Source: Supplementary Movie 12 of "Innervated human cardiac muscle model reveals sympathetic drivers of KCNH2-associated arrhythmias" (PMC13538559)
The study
The authors build ring-shaped engineered human myocardium (EHM) from human iPSC-derived cardiomyocytes and foreskin fibroblasts in collagen, held on flexible holders. They place a sympathetic neuronal organoid (SNO) in the ring and let the two fuse, giving innervated EHM (iEHM). They then test whether neurons and heart muscle interact.

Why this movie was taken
It belongs to the optogenetic tests. In the iEHM, the SNO comes from an iPSC line with the red-shifted channelrhodopsin f-Chrimson under the human synapsin promoter, so only neurons should be light-sensitive; its EHM part is wild type. A standard EHM without SNO is the control for unspecific effects of light or heat. Both tissues are in one view, labelled iEHM (upper right) and EHM (lower left). No fluorescent marker is described. Printed text gives the light state (Light Off / Light On) and a clock in seconds, 0.0 to 242.8 s. Illumination and tissue appearance differ between light states. Tissue age, light settings and scale are not stated for this movie.

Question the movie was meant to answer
Does light affect the spontaneous beating of either tissue, and do the two differ?

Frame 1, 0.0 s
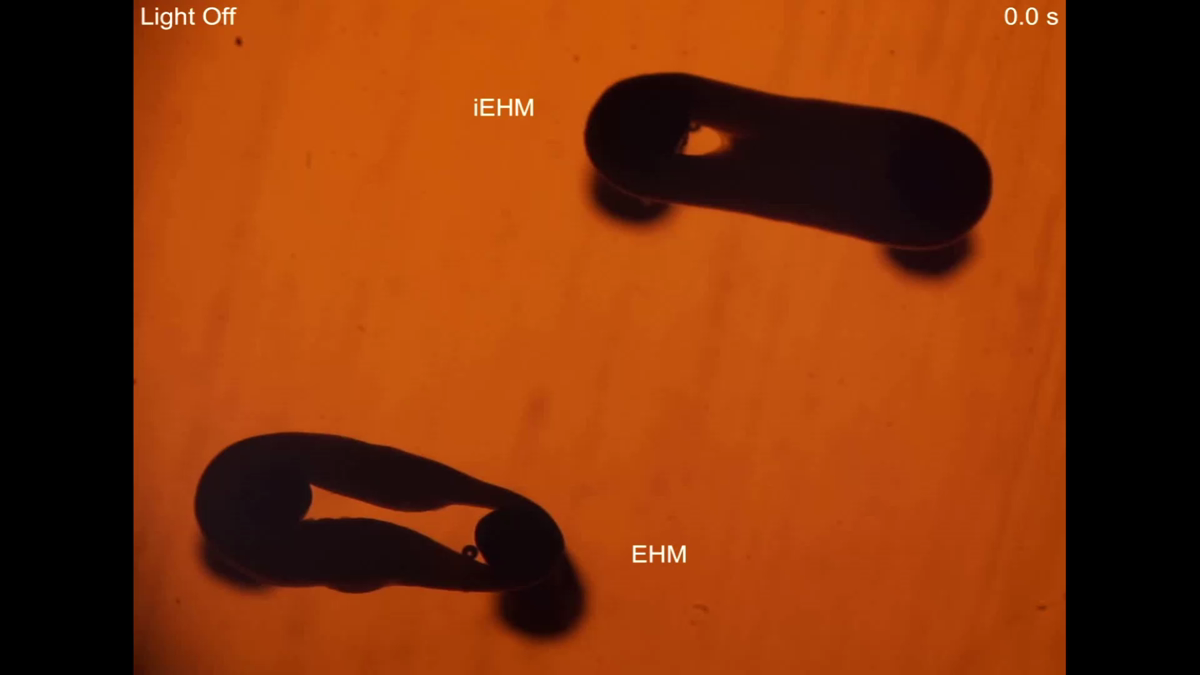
Two strips of engineered human heart muscle are held on pairs of flexible holders, which load the tissue and bend as it shortens. In each, iPSC-derived cardiomyocytes, coupled to one another within a collagen matrix remodelled by fibroblasts, should generate their own rhythm: pacemaking cells depolarise, the action potential spreads through gap junctions, and calcium release drives a twitch of the whole ring.

The control EHM shows this plain architecture, two muscle arms around an open lumen. In the iEHM dense tissue closes most of the lumen, leaving one small gap beside a holder, which fits a sympathetic organoid fused into the ring, although cell types cannot be told apart in silhouette.

Light should open f-Chrimson in the neurons and make them fire. If their axons reach the muscle, released noradrenaline would be expected to act on beta-adrenoceptors, raise cAMP and speed pacemaking over seconds. The EHM lacks this route, so a change there would point to light or heat itself.

Both tissues are now at their Light Off baseline. One frame cannot reveal beat rate or contraction phase. Viewing light is still present, so "off" is not darkness, and whether it weakly excites f-Chrimson is unknown.

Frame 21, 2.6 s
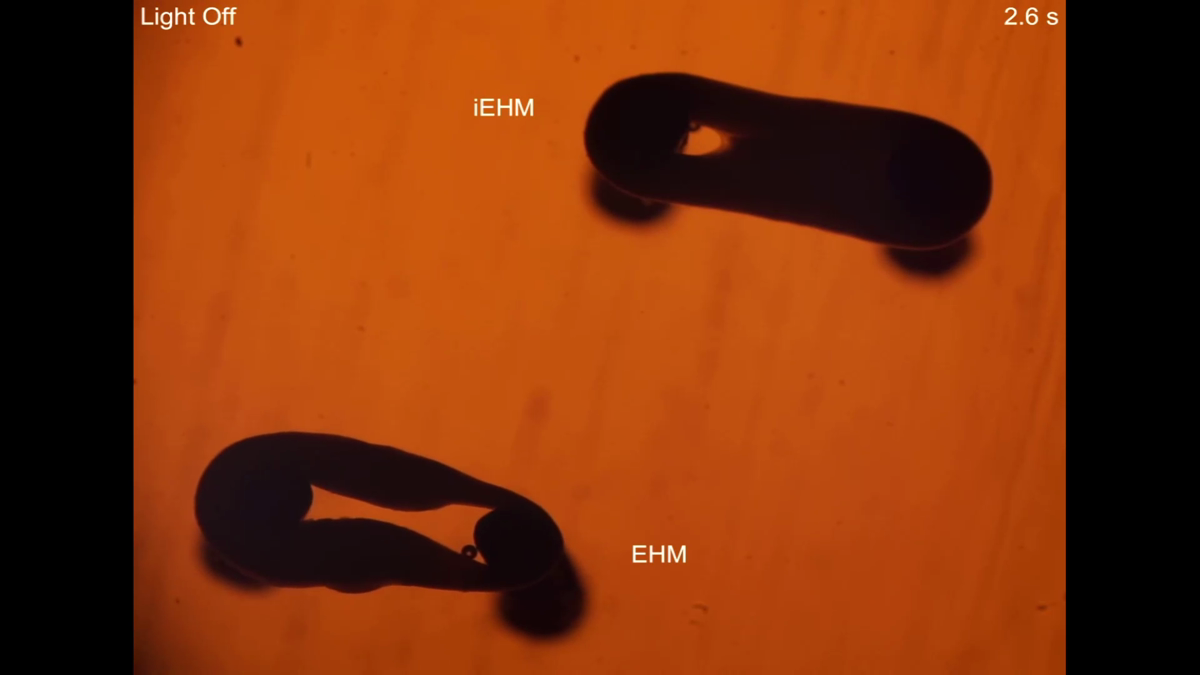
The control EHM beats spontaneously while the stimulation light is off, so its cardiomyocytes do not need nerve input to start a contraction. At about 2.1 s both ends of the ring draw toward each other, shortening it by roughly 4 to 5%, and by 2.6 s it is back at or very close to its resting length. The whole ring shortening and recovering within about 1.1 s fits one propagated action potential: calcium release switches on crossbridges in coupled cells, then calcium reuptake lets the muscle relax as the bent holders spring back. Slow contracture by fibroblasts would not reverse this fast.

The iEHM keeps its resting length throughout, even at half-second steps that a one-second twitch could hardly escape. It is therefore between beats or quiescent, and 2.6 s cannot tell which or show that the organoid restrains it. One EHM beat gives no rate, and neither tissue has yet been tested with light.

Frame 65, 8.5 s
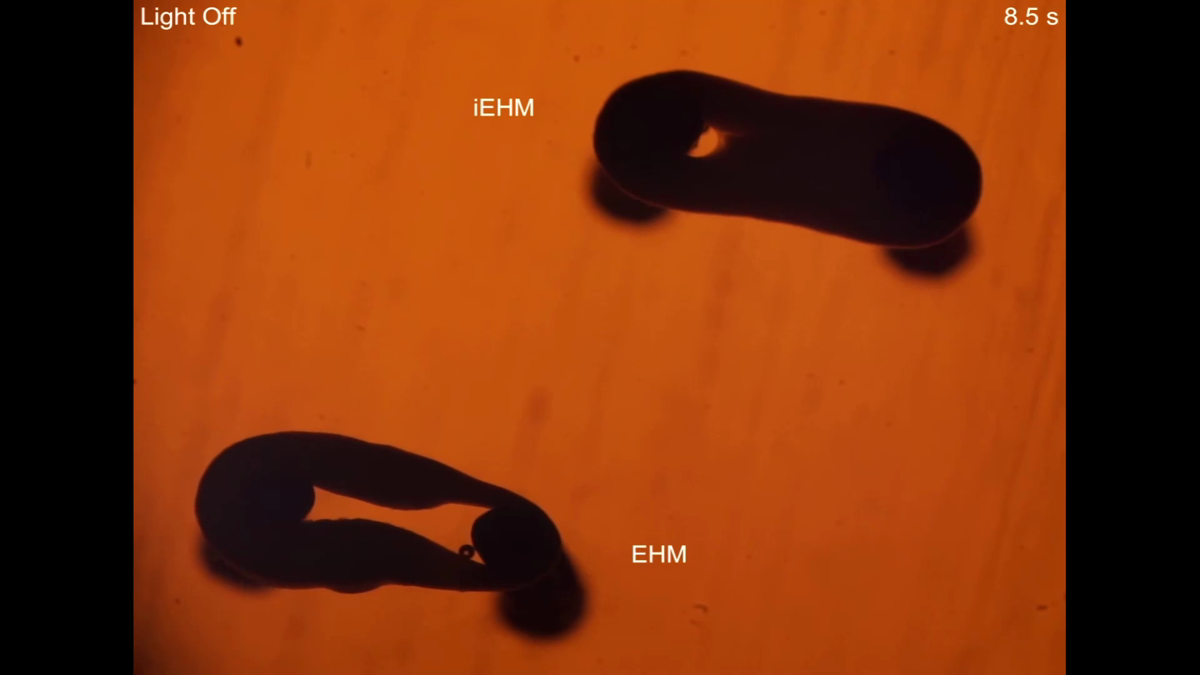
The iEHM muscle also beats by itself with the stimulation light off, so the fused organoid has not silenced it or mechanically locked the ring. It holds resting length through 8.0 s, then by 8.5 s both ends have moved inward, shortening it by about 4 to 5%, and the remaining lumen gap has narrowed. The ends shift while the blurred structures beneath them, probably the holder bases, stay put, as expected if calcium-activated crossbridges bend the holders. Relaxation is not yet seen, but such a rapid onset after steady rest fits a twitch better than slow fibroblast contracture.

The EHM has just fired its second twitch: it was strongly shortened at 8.0 s and is down to its last 1% or so by 8.5 s, so it leads the iEHM by about half a second. A single near-coincidence does not show that the two tissues are synchronised. The two EHM beats, at 2.1 and 8.0 s, lie about 6 s apart.

The iEHM was quiet for the whole 8 s before this beat, so its rhythm is slow too, but one beat sets no rate. What triggered it, muscle pacemaking or spontaneous nerve firing, is unresolved.

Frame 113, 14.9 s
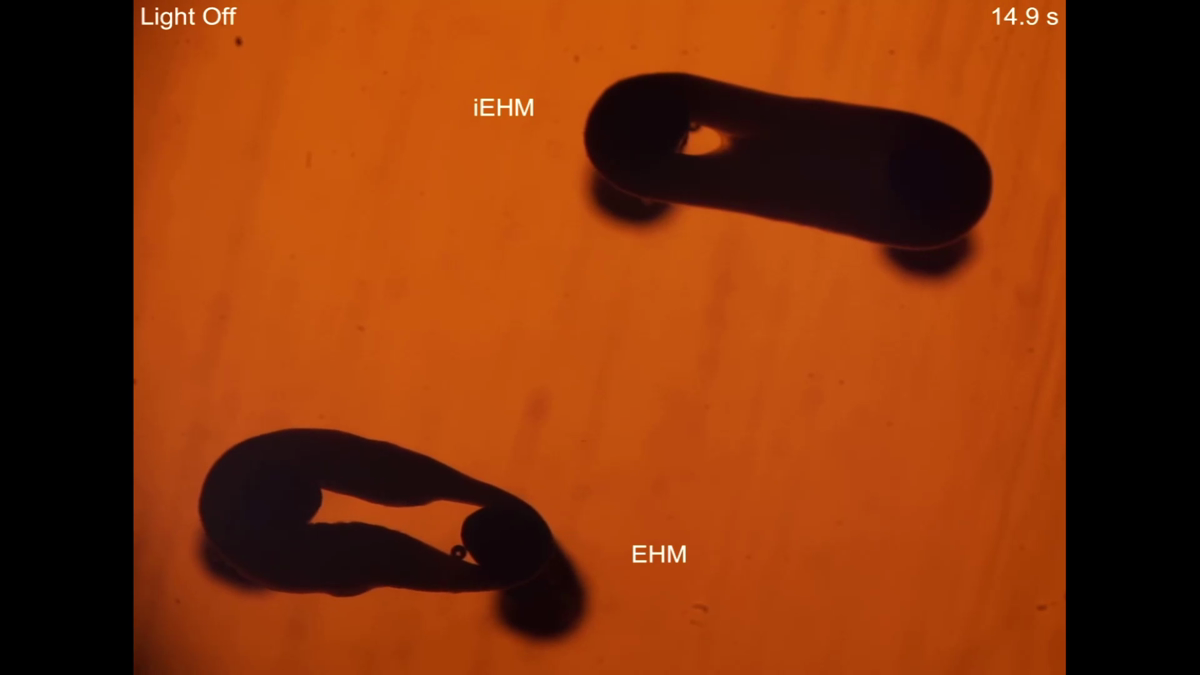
The iEHM contraction now proves to be a true twitch. By 9.5 s its muscle has relaxed, the holders have pulled the ring back to resting length and the lumen gap has reopened. Calcium reuptake probably ended crossbridge cycling within about a second, too fast for fibroblast contracture to be the cause. The iEHM then stays at rest up to 14.9 s.

The EHM rests from 9.5 to 13.8 s, then contracts again by 14.9 s: both ends move inward, shortening the ring by about 4%, and the arms bulge slightly outward as they shorten. The iEHM stays long during this beat, so the two tissues do not fire simultaneously, as expected of separate pacemakers.

EHM beats at 2.1, 8.0 and 14.9 s lie 5.9 and 6.9 s apart, a slow and slightly irregular rhythm without any nerve input. The iEHM has gone more than 6 s without a second beat, so it is no faster. All of this is still the Light Off baseline, so neuronal influence remains untested.

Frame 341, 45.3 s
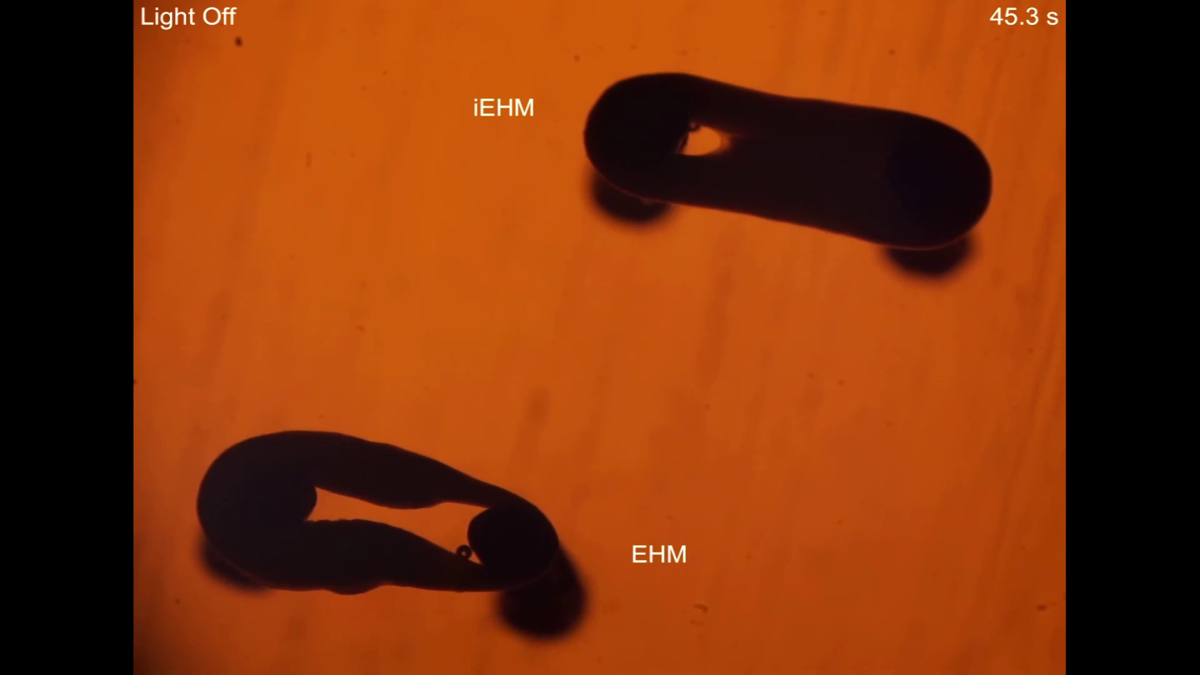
Both muscles settle into slow, spontaneous beating of nearly the same rate through the Light Off baseline, with or without neurons. The iEHM twitches near 16.5, 26.1, 33.1 and 40.5 s, each time shortening by up to about 4 to 5%, narrowing its lumen gap and recovering within about a second. The EHM twitches near 22.4, 30.4 and 38.4 s and is starting its next contraction at 45.3 s. Intervals are about 7 to 10 s in the iEHM and 7.5 to 8 s in the EHM.

The beats alternate one for one, each iEHM twitch following an EHM twitch by about 1.6 to 3.7 s. That lag wanders, as two separate pacemakers of similar rate would produce; weak influence through the shared bath cannot be ruled out, though no electrical link is expected.

Each tissue returns to the same resting length, so neither is developing a contracture and the holders recoil fully. Similar rates at baseline make the EHM a useful control: a change confined to the iEHM would stand out. Neuronal drive remains untested.

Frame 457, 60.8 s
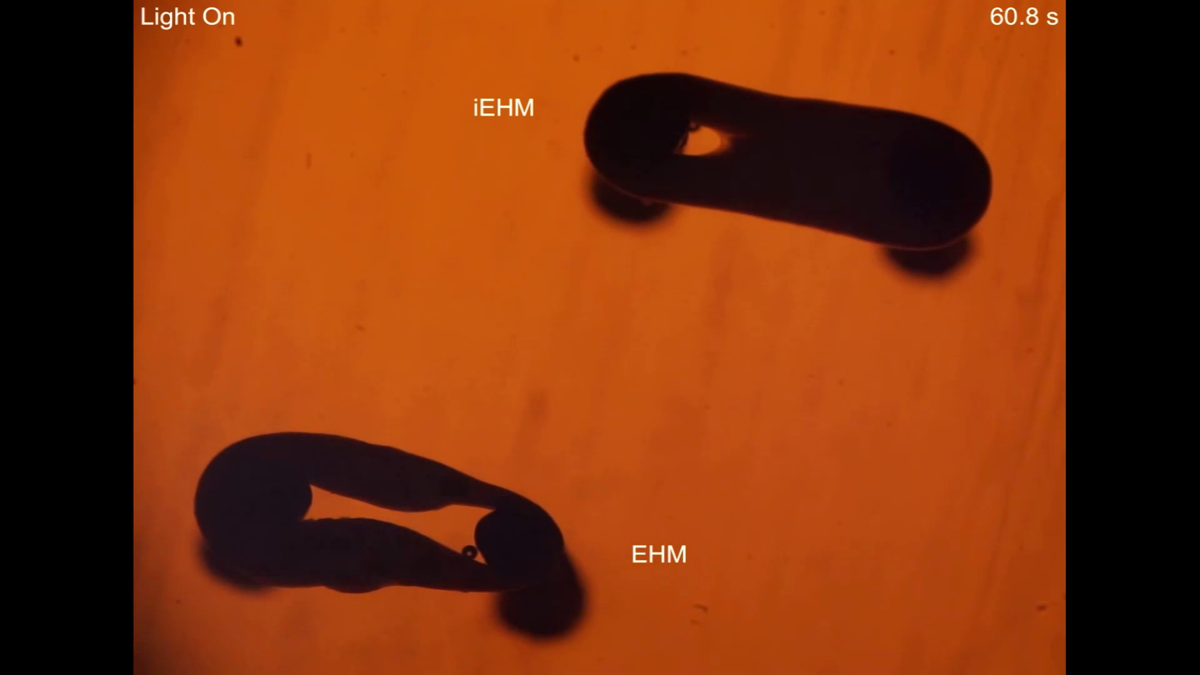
Both muscles keep their slow rhythm to the end of the baseline. The iEHM fires at 48.0 and 54.4 s, its ends drawing inward by about 4 to 5% and its lumen gap narrowing; the EHM peaks just after 45.3 s and fires again at 52.8 and 59.8 s. Calcium release and reuptake complete a full cycle within about a second each time, and the two tissues still fire about 1.6 to 2 s apart rather than together.

Across the whole first minute the iEHM makes seven beats and the EHM nine, both at intervals of about 7.5 s. The iEHM varies more, from about 6.4 to 9.6 s, which could reflect random pacemaker variation or spontaneous nerve firing.

The label turns to Light On at about 60.8 s, when both rings are at resting length and still dark silhouettes, so strong light has probably not yet reached the neurons. The test is whether beats now come closer together in the iEHM alone.

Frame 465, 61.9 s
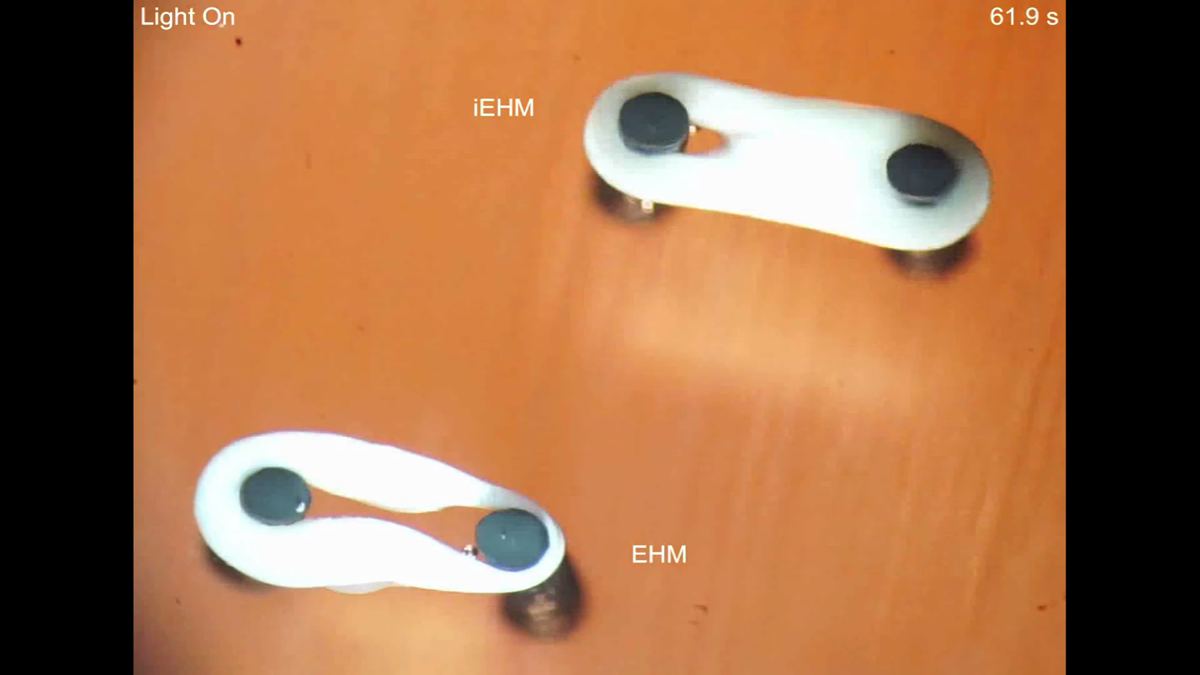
The neurons probably receive their first strong stimulation only now, and neither muscle has answered yet. Although the label already read Light On at 60.8 s, both tissues were still dark silhouettes; they are faintly front-lit by 61.3 s and strongly by 61.9 s.

Both rings keep their resting length and their ends stay in place through this rise, so light triggers no twitch within this first half second or so. That is expected: the wild-type cardiomyocytes should carry no channelrhodopsin, and f-Chrimson neurons would have to fire, release noradrenaline and raise cAMP in pacemaking cells before the rhythm changed.

The light reaches both tissues, making the EHM a usable exposure control. Each scatters it strongly, as dense collagen and cells do, so deeper neurons in the filled iEHM lumen probably receive less. The lumen tissue merges with the muscle arms without a visible border, consistent with fusion, though glare could hide one.

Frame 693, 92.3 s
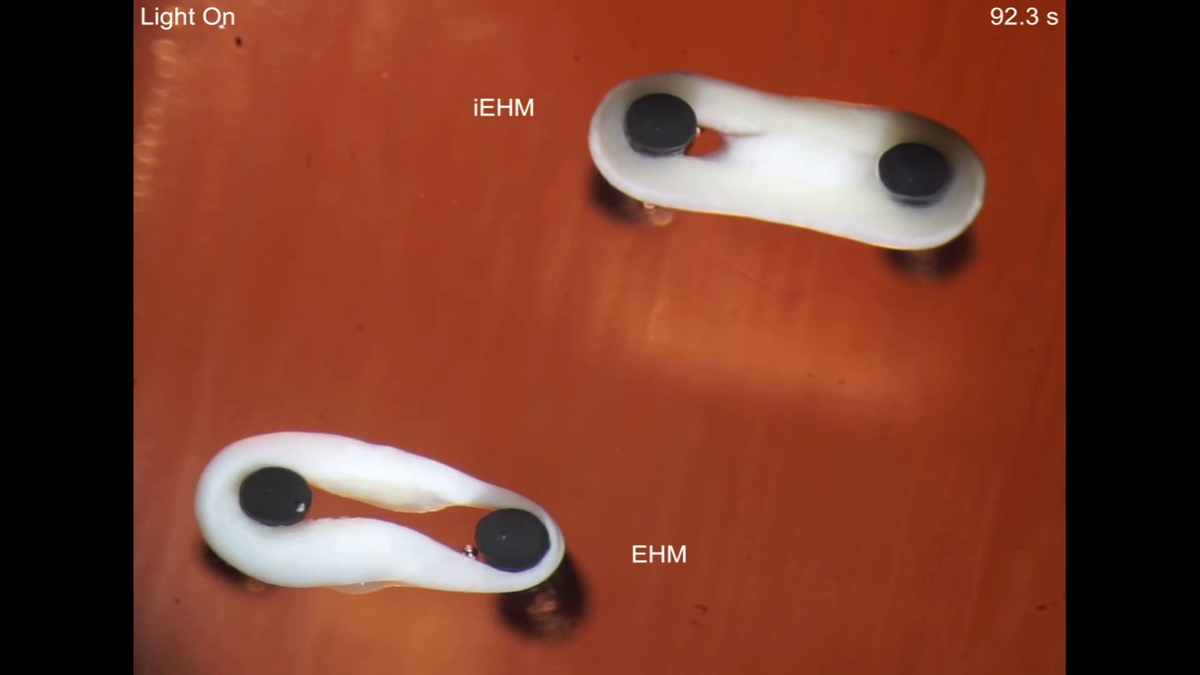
The iEHM muscle speeds up sharply under light while the neuron-free EHM keeps its own pace, which is the response expected if f-Chrimson neurons drive the heart muscle. The iEHM twitches at 62.4 s, about half a second after strong light arrives, then at 65.1 and 67.2 s and on through 92.3 s: 12 beats in 30 s, mostly 2 to 3 s apart, against about 7.5 s before. Each time the holders are drawn inward and the lumen gap narrows, with full recoil between beats. The EHM beats only four times (66.7, 73.6, 80.6 and 87.5 s), still 7 s apart, so the same light or its heat does not speed muscle by itself.

The first beat could be the next spontaneous one, but the second comes far too early for the old rhythm. Neuronal firing and noradrenaline are not visible here. In other human co-cultures, lighting channelrhodopsin-bearing sympathetic-like neurons raised cardiomyocyte beating and propranolol blocked it [PMC7289887], so beta-adrenergic drive is the likely route.

Twitches look no larger than before, so the visible effect is on rate. With less glare, a faint seam runs from the iEHM lumen gap into a brighter central mass, probably the organoid, showing that the fusion is not seamless.

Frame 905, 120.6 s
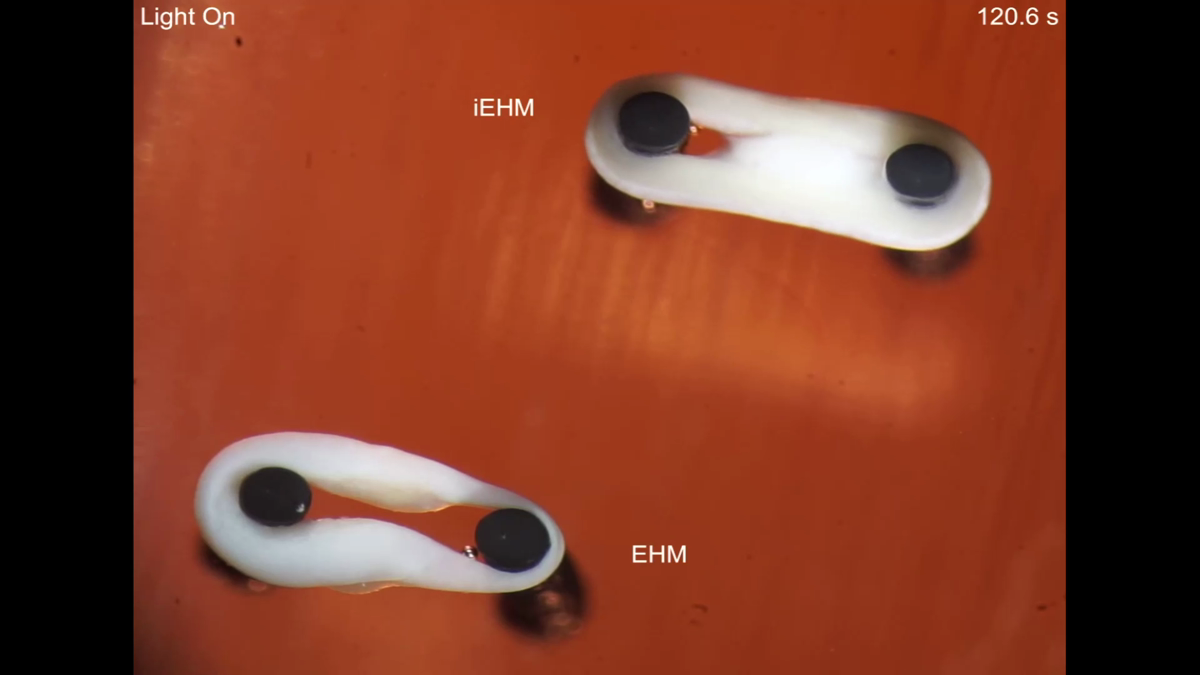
The neurons' light keeps the iEHM beating about twice as fast as the EHM, but the effect eases during the second half minute. The iEHM twitches at 95.0, 98.2, 101.9, 105.7, 109.4, 113.1, 116.9 and 120.1 s; its intervals lengthen from about 2.7 s to about 3.7 s, still half the baseline spacing. Neurons firing less as stimulation continues, falling transmitter release or desensitising beta-adrenoceptors could each cause this easing; the movie cannot separate them.

The EHM holds its 7 s rhythm (94.5, 101.4, 108.3 and 115.8 s), so a minute of the same light neither speeds nor stops muscle without neurons. Beats of the two tissues sometimes fall close together, as near 101.9 s, which different rates make unavoidable.

Over the whole light period the iEHM makes 20 beats in about 60 s and the EHM eight. The iEHM twitches remain at up to 4 to 5% shortening and about a second long, so no stronger contraction or faster relaxation accompanies the higher rate at this time resolution. Full recoil of both rings argues against a light- or heat-induced contracture.

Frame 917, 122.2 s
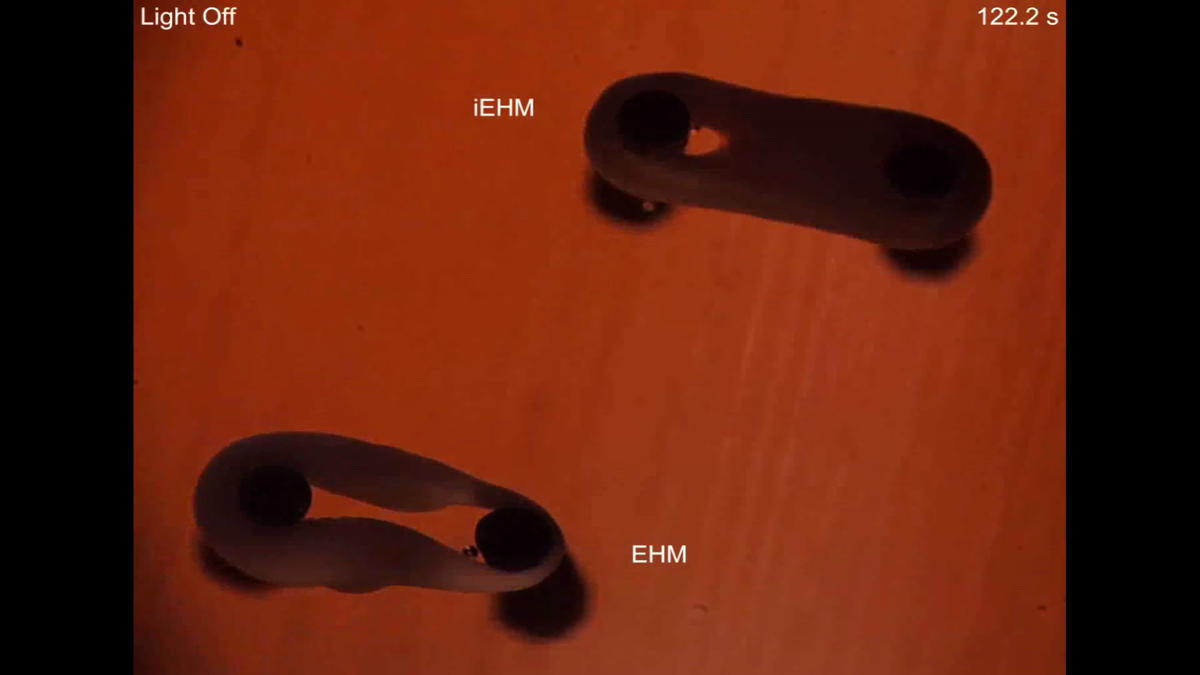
The roughly one-minute light stimulus to the neurons ends here, and neither muscle responds at once. The front light falls away between 121.1 and 121.7 s, slightly before the label changes to Light Off, and by 122.2 s both tissues are close to silhouettes again. Both rings stay at resting length throughout with their holders recoiled, so losing the light neither triggers a twitch nor releases any held tension. This again argues that light was not keeping either muscle partly contracted.

In the iEHM, f-Chrimson should close within milliseconds; its closing time constant is about 6 ms in other cells [PMC5931537]. That ends the light-driven depolarisation of the neurons. Any noradrenaline effect should fade more slowly, as transmitter is taken up or diffuses away and phosphodiesterases break down cAMP. If the neurons were holding the rate up, the iEHM should now lose its 3 to 4 s rhythm while EHM timing stays close to 7 to 8 s. Its last beat was at 120.1 s, so the 2 s since then are still within its fast spacing and too short to judge.

